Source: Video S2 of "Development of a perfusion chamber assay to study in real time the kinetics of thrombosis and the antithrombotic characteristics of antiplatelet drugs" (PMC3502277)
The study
The authors draw human blood, anticoagulated with a factor Xa inhibitor, through glass capillaries coated with human type III fibrillar collagen at arterial shear rates, and film platelet deposition with and without antiplatelet drugs.

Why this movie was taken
It shows blood in which the ADP receptor P2Y12 is fully blocked, most likely by 100 µM 2-MeSAMP added in vitro. Platelets are labelled in whole blood with rhodamine 6G. The view is a tilted three-dimensional reconstruction of fluorescence over the capillary wall; for a companion movie, the colour is said to run from red to white peaks as platelet accumulation rises. The imaged area is 360 x 270 µm. Images were recorded at 1 per second, usually for 5 min, but the time between these 67 frames is not stated. Shear is 1000 or 1500/s (unsure which). No clock or scale bar is visible in the frames seen, and flow direction is not given.

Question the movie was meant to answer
How does platelet accumulation on collagen change over time when P2Y12 is blocked?

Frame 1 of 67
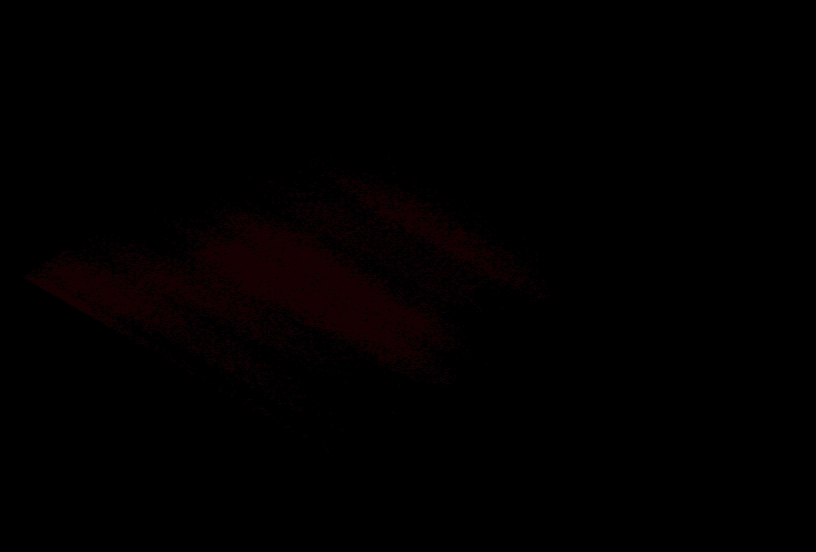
The collagen wall carries no detectable platelet aggregates yet: rhodamine 6G fluorescence barely exceeds background, and even after strong brightening it is a flat, grainy, banded haze with no discrete platelet-sized spots or peaks. The haze is probably dye in passing blood, uneven illumination or camera noise, so I would not read the bands as platelet deposits.

The system is a model of an injured artery, in which flowing human blood meets exposed type III collagen. In such flow, red cells are known to push platelets toward the wall. There, plasma von Willebrand factor binds the collagen and catches platelets through GPIb, slowing them enough for GPVI and integrin α2β1 to engage collagen, activate them and hold them firmly. Activated platelets then release ADP and thromboxane A2. ADP triggers activation through P2Y1, and P2Y12, by lowering cAMP and supporting PI3K signalling, keeps αIIbβ3 in its fibrinogen- and VWF-binding state, so platelets stick to one another and the thrombus thickens. Factor Xa inhibition limits thrombin generation and fibrin formation, leaving mainly the platelet response.

With P2Y12 blocked, first-layer adhesion should be largely spared, whereas stable growth in height should suffer. The movie tests whether platelets still accumulate, and whether their aggregates last.

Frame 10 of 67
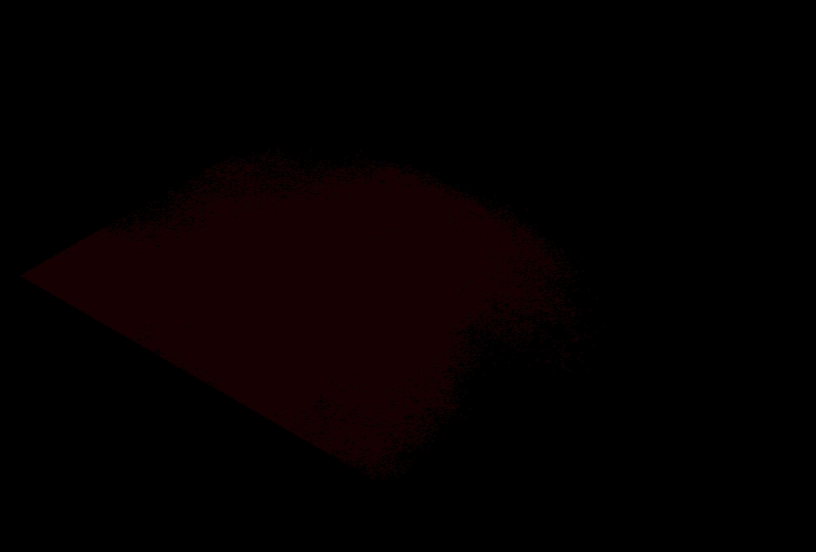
The collagen wall still shows no platelet aggregates. Rhodamine 6G fluorescence now spreads across most of the near wall, but as recorded it remains barely above background, with no peaks or fixed platelet-sized spots.

The haze did not build steadily. It spread, dropped abruptly across the field, returned as soft patches instead of straight bands, then filled in again. Firmly held platelets should leave a pattern that persists and grows, so this loss and reorganization supports the earlier view that the bands were not deposits. More likely, labelled blood was entering or passing, or focus, illumination or background changed; the frames cannot separate these.

A sparse first layer of platelets, held through VWF–GPIb and collagen receptors, could be forming beneath the haze, but it is not resolved here. The absence of aggregates this early cannot yet be credited to P2Y12 blockade, because thrombi with working P2Y12 also need time to grow.

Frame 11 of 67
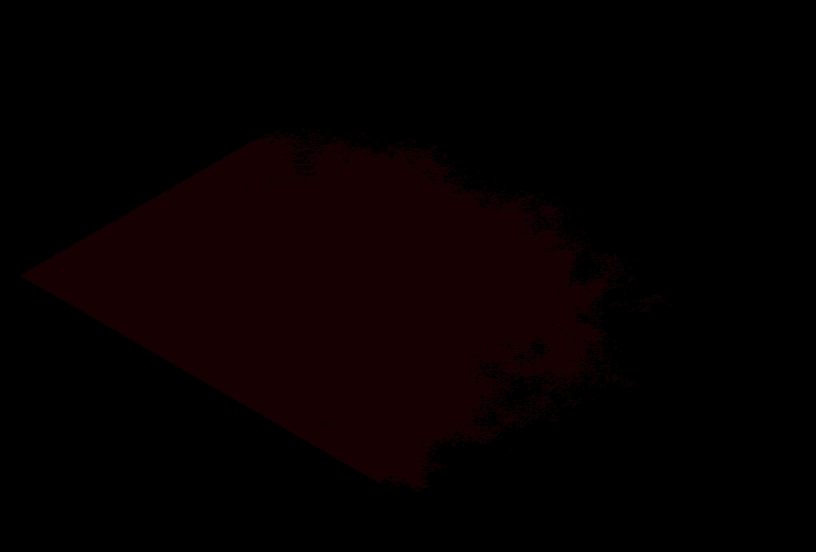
The collagen wall still carries no resolved platelet aggregates, but rhodamine 6G fluorescence has spread farther across it in a single frame, and its margin has turned from a smooth, grainy fade into clumps separated by dark gaps. The signal remains barely above background and raises no peaks. Because only the faintest display level is involved, a very small rise in fluorescence could produce this spread.

The clumpy margin is the first hint of structure coarser than camera grain. It could come from scattered platelets beginning to tether and adhere through VWF–GPIb and the collagen receptors, the steps least dependent on P2Y12. Labelled platelets passing out of focus, or red cells shading the light unevenly, could give the same texture. Earlier haze vanished and re-formed, so I would call this adhesion only if the same clumps stay in place and brighten. It says nothing yet about the effect of P2Y12 blockade on thrombus growth.

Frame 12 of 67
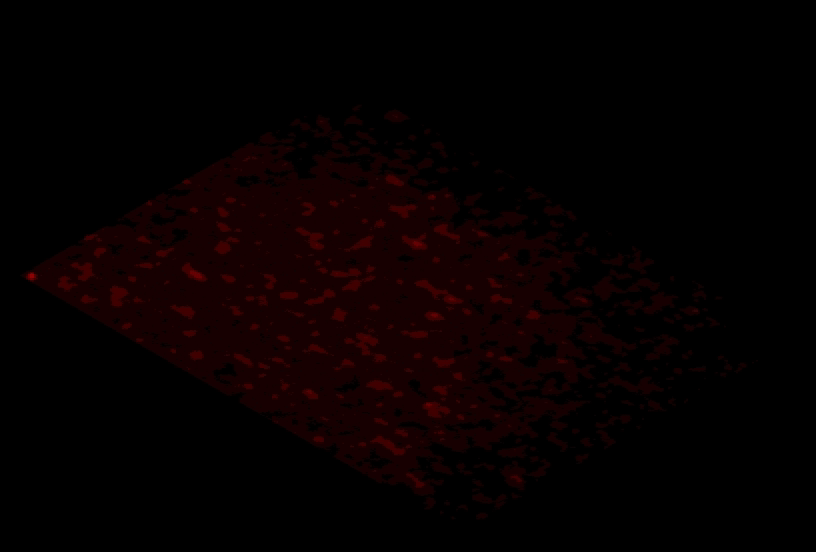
Discrete rhodamine 6G-labelled bodies, probably platelets and small platelet clusters, now appear across the collagen wall. Where frame 11 showed almost even haze, there are dozens of separate spots, including in the formerly dark far part. Judged against the 360 × 270 µm field, the smallest are only a few micrometres across, near single-platelet size. Others are roughly 10 µm or more, suggesting neighbouring platelets, early clusters or motion blur.

Their near-simultaneous appearance across the field is too abrupt to read as a measured adhesion rate. Labelled blood may have just reached the field, with platelets tethering through VWF–GPIb and collagen receptors, or the wall may have come into focus and revealed platelets already there. One frame cannot separate held platelets from passing ones.

The spots remain dim, without tall peaks, which fits sparse initial deposition. Such early capture is expected even with P2Y12 blocked, so the drug's effect should show in whether these spots persist and thicken.

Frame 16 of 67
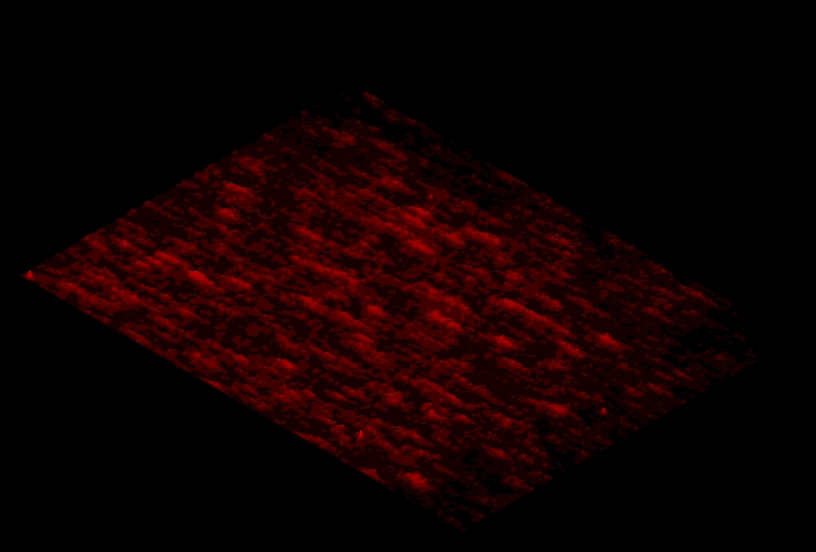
Platelets are now accumulating on the collagen. Several of the clusters seen at frame 12 stay in place through frame 16, brightening and widening, while new rhodamine 6G-labelled deposits fill the spaces between them and reach the far part of the wall. This persistence answers the earlier doubt: at least these clusters are held platelets, not passing cells. The gaps stay dark as the clusters brighten, so a general rise in background cannot explain the change, though focus may contribute.

Deposits increasingly merge into streaks running roughly along the long side of the field. Platelets may be following collagen fibrils or attaching upstream and downstream of those already held; without a known flow direction, I cannot choose.

VWF–GPIb capture followed by collagen-receptor adhesion probably drives this spread, with some platelet–platelet binding possible where clusters thicken. P2Y12 blockade therefore does not prevent initial accumulation. Signal remains low, without tall peaks, but it is too early to credit the drug.

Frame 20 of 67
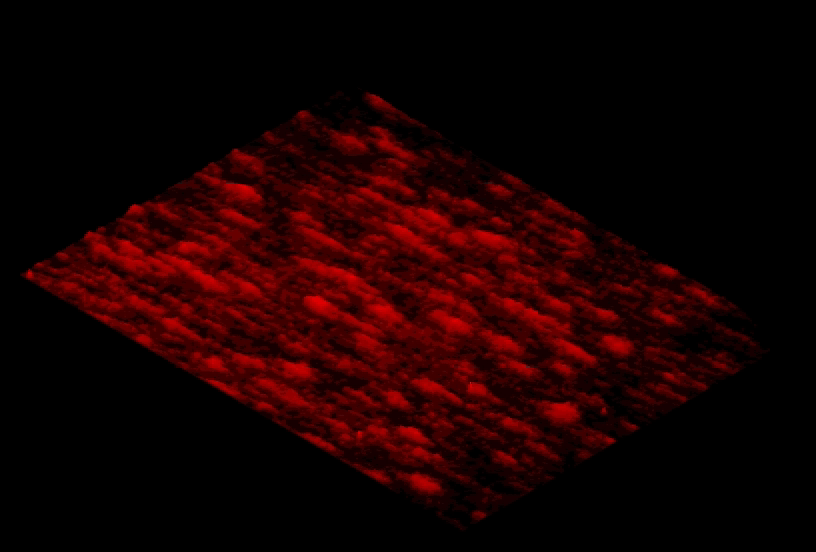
Platelets are now building on deposits already held to the collagen, rather than only covering new wall. Nearly all the main clusters from frame 16 stay in place and become brighter, broader mounds, while neighbouring deposits join into longer streaks and dark gaps narrow. Growth concentrated on existing clusters suggests that captured platelets recruit others, probably through αIIbβ3 bridged by fibrinogen or VWF. With P2Y12 blocked, collagen signalling through GPVI, thromboxane A2 and ADP acting on P2Y1 could still supply enough activation for this early cohesion.

Several clusters lengthen mainly toward the same end of the field, which fits platelets being added in a flow-aligned tail, though fibril direction remains possible.

Brightening comes in field-wide jumps, so uneven frame spacing or exposure may contribute, and I would not read a rate from it. No cluster is visibly lost. The signal stays low on the scale, without tall peaks; whether these mounds keep growing or shed platelets is the test of P2Y12 blockade.

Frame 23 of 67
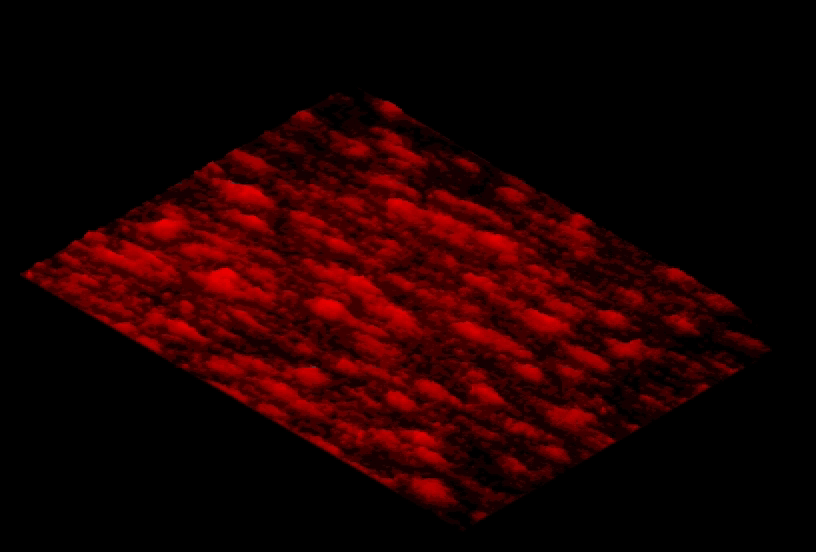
The platelet aggregates keep growing despite P2Y12 blockade, and they now look mobile as well. Most mounds held since frame 20 remain recognisable and are broader, but many sit several micrometres farther toward the end where their tails point. The shifts are unequal between aggregates, so drift of the whole field cannot easily explain them all. Probably flow drags deformable aggregates downstream, or platelets join the downstream side as others leave upstream. This makes flow toward that end more likely and qualifies my earlier "stay in place".

The largest changes come in the single step to frame 23, near the opposite end. A cluster that had been brightening at the edge leaves its site, and a matching mound stands roughly 25 µm tailward, so it probably slid as a unit. Close by, the head half of a long streak dims as a compact mound rises on its tail half, as if platelets had been pushed together or an aggregate had landed there. Both are too fast for platelets adding one at a time.

Two compact mounds also become flatter or more irregular. That could be early loosening of αIIbβ3-dependent cohesion, which P2Y12 normally sustains, though no aggregate is clearly lost. In the companion movie of untreated blood the mounds show no measurable shift as they grow, which makes the mobility more likely to come from the block, with only one movie of each.

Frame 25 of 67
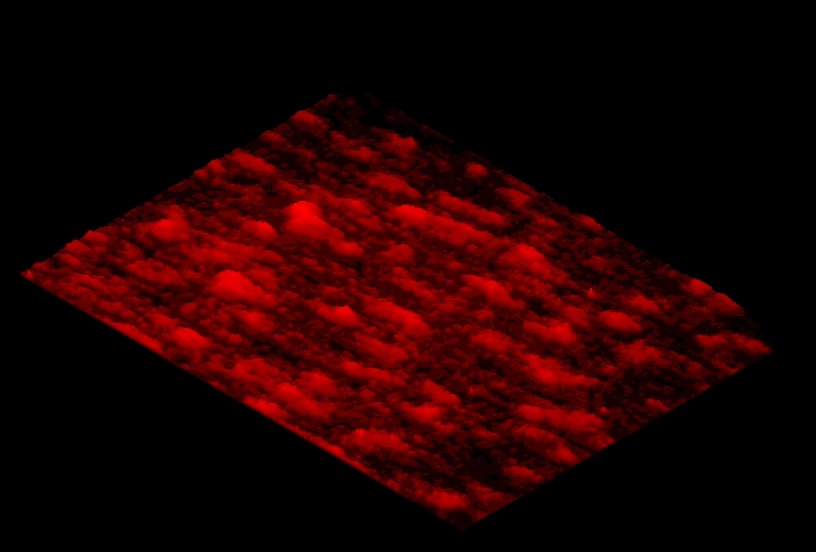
The platelet aggregates are now being remodelled as much as enlarged: cohesion holds them together, but flow appears to slide, stretch and break some of them. A mound held at one site since about frame 17, nearer the head end, leaves it at frame 24 as a stretched, oblique mass. By frame 25 a taller mound stands roughly 35–40 µm tailward. It probably rolled or slid as a unit and joined platelets already there, although detachment plus a new arrival remains possible. The mound that rose over a streak at frame 23 shifts only a few micrometres and enlarges, so these two become the tallest.

Farther toward the tail end, a streak fuses with the mound ahead of it, then parts, leaving a dimmer remnant behind a bright downstream piece. A nearby compact mound vanishes from its site in the step to frame 24, just as new signal appears about 30 µm tailward and joins the next deposit. That could be the same aggregate relocating.

Such weak anchoring fits poorly sustained αIIbβ3 activation under P2Y12 blockade. Shear alone could remodel thrombi too, but untreated mounds in the companion movie keep their sites as they grow. Other large aggregates persist, so accumulation is partly redistributed rather than simply lost.

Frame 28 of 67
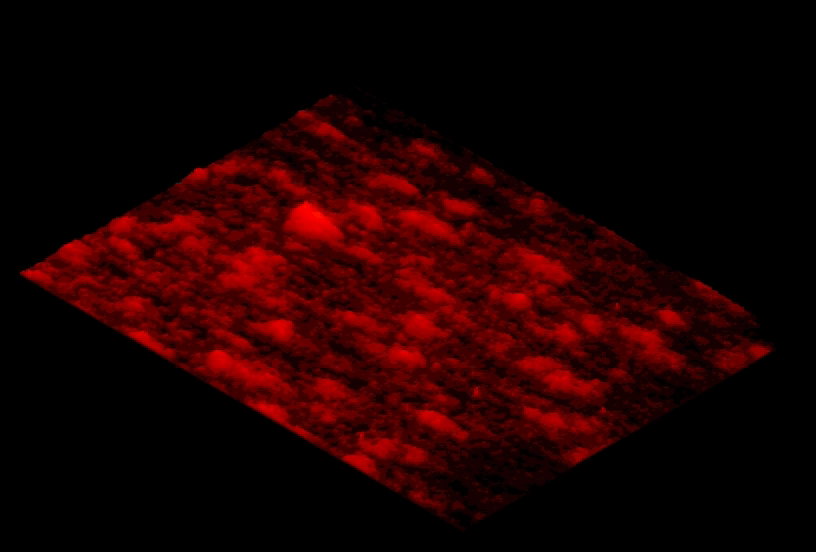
Large platelet aggregates are now breaking away, while the platelets beneath them stay on the collagen. One of the two tallest mounds persists and even broadens through frame 27, then disappears by frame 28, leaving a low, ragged patch. No matching mound appears farther along, so embolisation or rapid breakup is more likely than a short slide. This strengthens the case for real loss, beyond the mainly local redistribution I proposed at frame 25.

The remaining patch suggests that platelet–platelet bonds failed before collagen adhesion did. That would fit αIIbβ3 cohesion being poorly sustained without P2Y12. Shear on a tall mound might tear any thrombus, but untreated mounds in the companion movie grow taller than these without one seen to break away. In other work, P2Y12 blockade likewise increases embolisation from thrombi on collagen at arterial shear (PMC2853564).

Anchoring varies: the other tall mound holds and widens, while one near the long edge shifts roughly 25 µm tailward, meets existing deposits and stops. A smaller mid-field mound fades, and an edge deposit at the tail end vanishes. Gaps also darken slightly, so dimming alone cannot measure net loss.

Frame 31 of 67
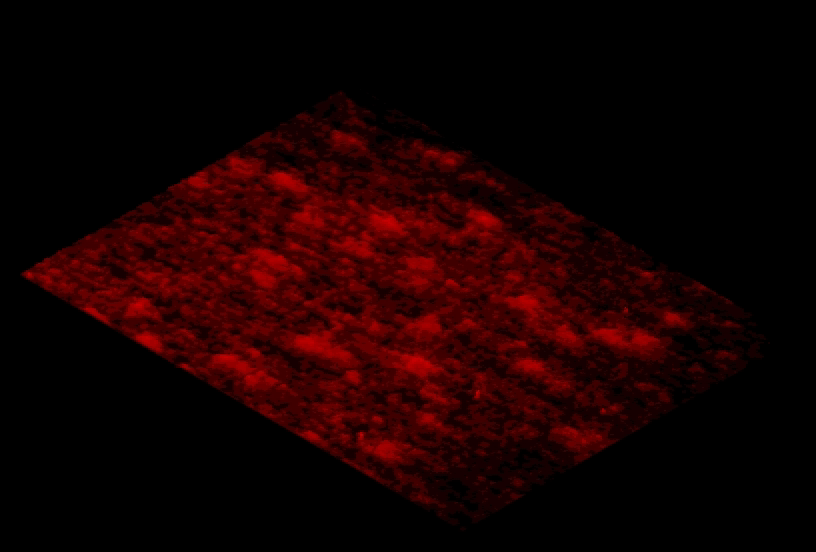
The platelet aggregates are now failing faster than they are rebuilt, and the thrombus is thinning toward a low layer. The tallest remaining mound holds through frame 30 while stretching tailward, then vanishes by frame 31, leaving only faint patches. No equally tall mound appears farther along, so it probably embolised or broke up, repeating the loss at frame 28. Several smaller deposits near the long edge and tail end disappear or shrink earlier, while a mid-field mound slides roughly 15–20 µm tailward and flattens into a streak. Tiny fixed spots keep their positions, which argues against field drift.

Stretching before release suggests that drag overcame platelet–platelet bonds, consistent with αIIbβ3 activation fading without P2Y12. The fine granular layer remains, as expected if collagen adhesion is less dependent on P2Y12. Overall dimming could partly reflect focus or exposure, but losses are uneven: one pair of deposits near the tail end merges and dims only about as much as the whole field.

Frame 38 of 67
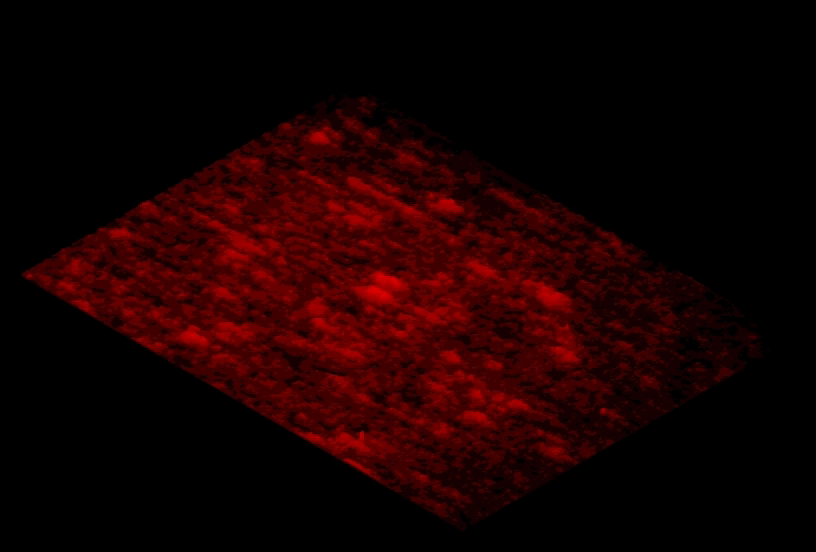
The thrombus is now turning over: platelet aggregates are lost, the adherent layer stays, and smaller aggregates re-form on it. Through frame 33 several mounds persist, and one in mid-field slides about 25 µm tailward. By frame 35 most have flattened or gone, including the merged tail-end pair. From there two neighbouring central deposits brighten, widen and join by frame 38, while another mound creeps tailward and disappears by then. Frame 31's trend toward a low layer was therefore not lasting.

Platelets held on collagen probably keep capturing others through VWF–GPIb, with thromboxane A2 and P2Y1 supporting brief αIIbβ3 cohesion. Without P2Y12 that cohesion would be expected to fade, so mounds might repeatedly tear off before packing tightly. Rebuilding fits this, since adhesion does not depend strongly on P2Y12. The cycle is not a feature of every thrombus on this collagen: in the companion movie of untreated blood, mounds stay at their sites and only grow. The central deposits may include drifting aggregates that fused, not only newly recruited platelets. The aggregates remain low, with no net gain in tall mounds.

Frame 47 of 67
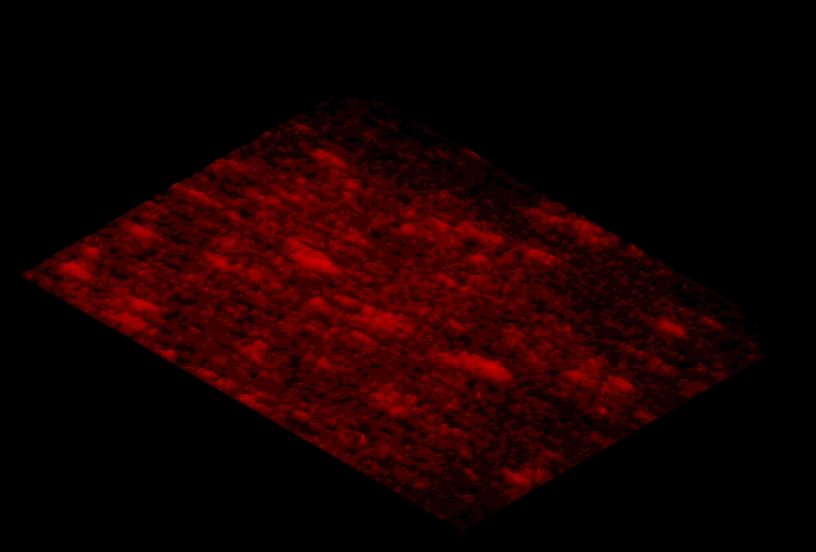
The platelet layer rebuilds part of its mounds, then loses them again: aggregates form, creep tailward, stretch and disperse, while the low adherent layer persists. Regrowth peaks near frame 42, when the bright, raised area is about twice that at frame 38 but still under a third of its earlier maximum. By frame 47 it has fallen back.

The central pair that joined by frame 38 does not consolidate. By frame 41 it is a streak roughly 25–30 µm tailward, and it then thins. A mound near the far long edge brightens by frame 43 and holds through 45, but by 47 only low patches remain there. Meanwhile, two neighbouring deposits tailward of centre merge and lengthen into one of the brightest aggregates, and a mound nearer the head end also draws out tailward. Tiny spots fixed to the wall do not move, so the whole field has not drifted.

Most changes are now sliding and spreading, which suggests αIIbβ3 bonds strong enough to gather platelets but too weak or short-lived for tight packing. Absent P2Y12 signalling would explain that. Over the whole interval gain roughly balances loss, with peaks at frame 47 about as low as at frame 38.

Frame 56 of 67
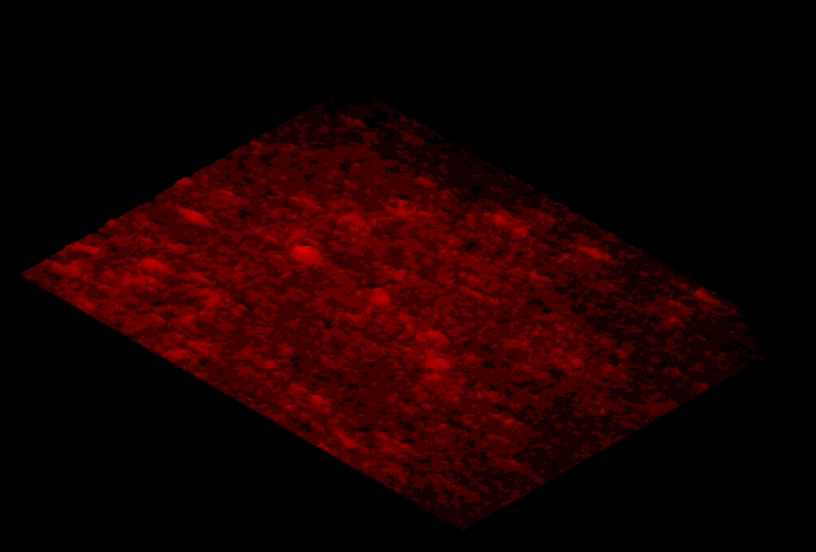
The platelet layer passes through another full cycle of loss and partial rebuilding. The long aggregate that had merged tailward of centre vanishes in the step to frame 48, and the two elongated central deposits nearer the head end dim and break into low patches by frames 50–51. Most tail-end mounds also fade, leaving mainly the adherent layer.

New, more compact aggregates then rise on it. One appears by frame 51, peaks at 53 and is gone by 55. Another, a little nearer the head end, appears by 53, brightens and widens while creeping only a few micrometres tailward, and is the most prominent at 56. Their rounder form suggests newly gathered platelets not yet drawn out by flow.

Recruitment therefore still works without P2Y12, probably through GPIb capture and brief αIIbβ3 bonding, but few aggregates last. The gaps fill at frame 54 in a single field-wide step that leaves the mounds' brightness almost unchanged, and they stay filled. Fresh adhesion between mounds could contribute, but so sudden a step more likely includes a change in focus or background. There is still no net growth in height.

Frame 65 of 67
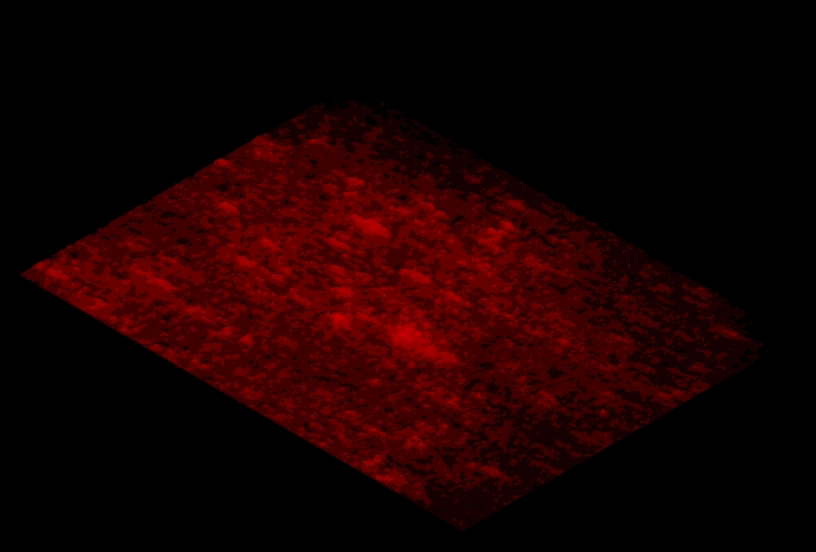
The platelet layer again trades one aggregate for another without thickening. The compact mound prominent at frame 56, which had crept only a few micrometres, slides roughly 30 µm tailward by frame 57, draws out into a streak at 58, and is reduced to low patches by 59. Its rounder form therefore did not mean firm anchoring.

A central aggregate gathers meanwhile. Its core rises from a deposit to one side of that slide, so it is probably not the same mound. It brightens by frame 61 and widens with a neighbouring patch that lies directly ahead of the slide and may hold some of the dispersed platelets. The core stays within a few micrometres of its site through 65, when it thins into a tail. Another deposit, roughly 110 µm away toward the head end, brightens by 65, while a head-end edge mound, held from 61 to 63, disappears.

Platelets held on collagen thus still recruit others, but P2Y12 loss probably leaves αIIbβ3 bonds too transient for most mounds to pack and resist drag. The low layer persists throughout. The longer-lasting central aggregate shows that cohesion is weakened rather than absent; P2Y1 and thromboxane A2 could sustain it.

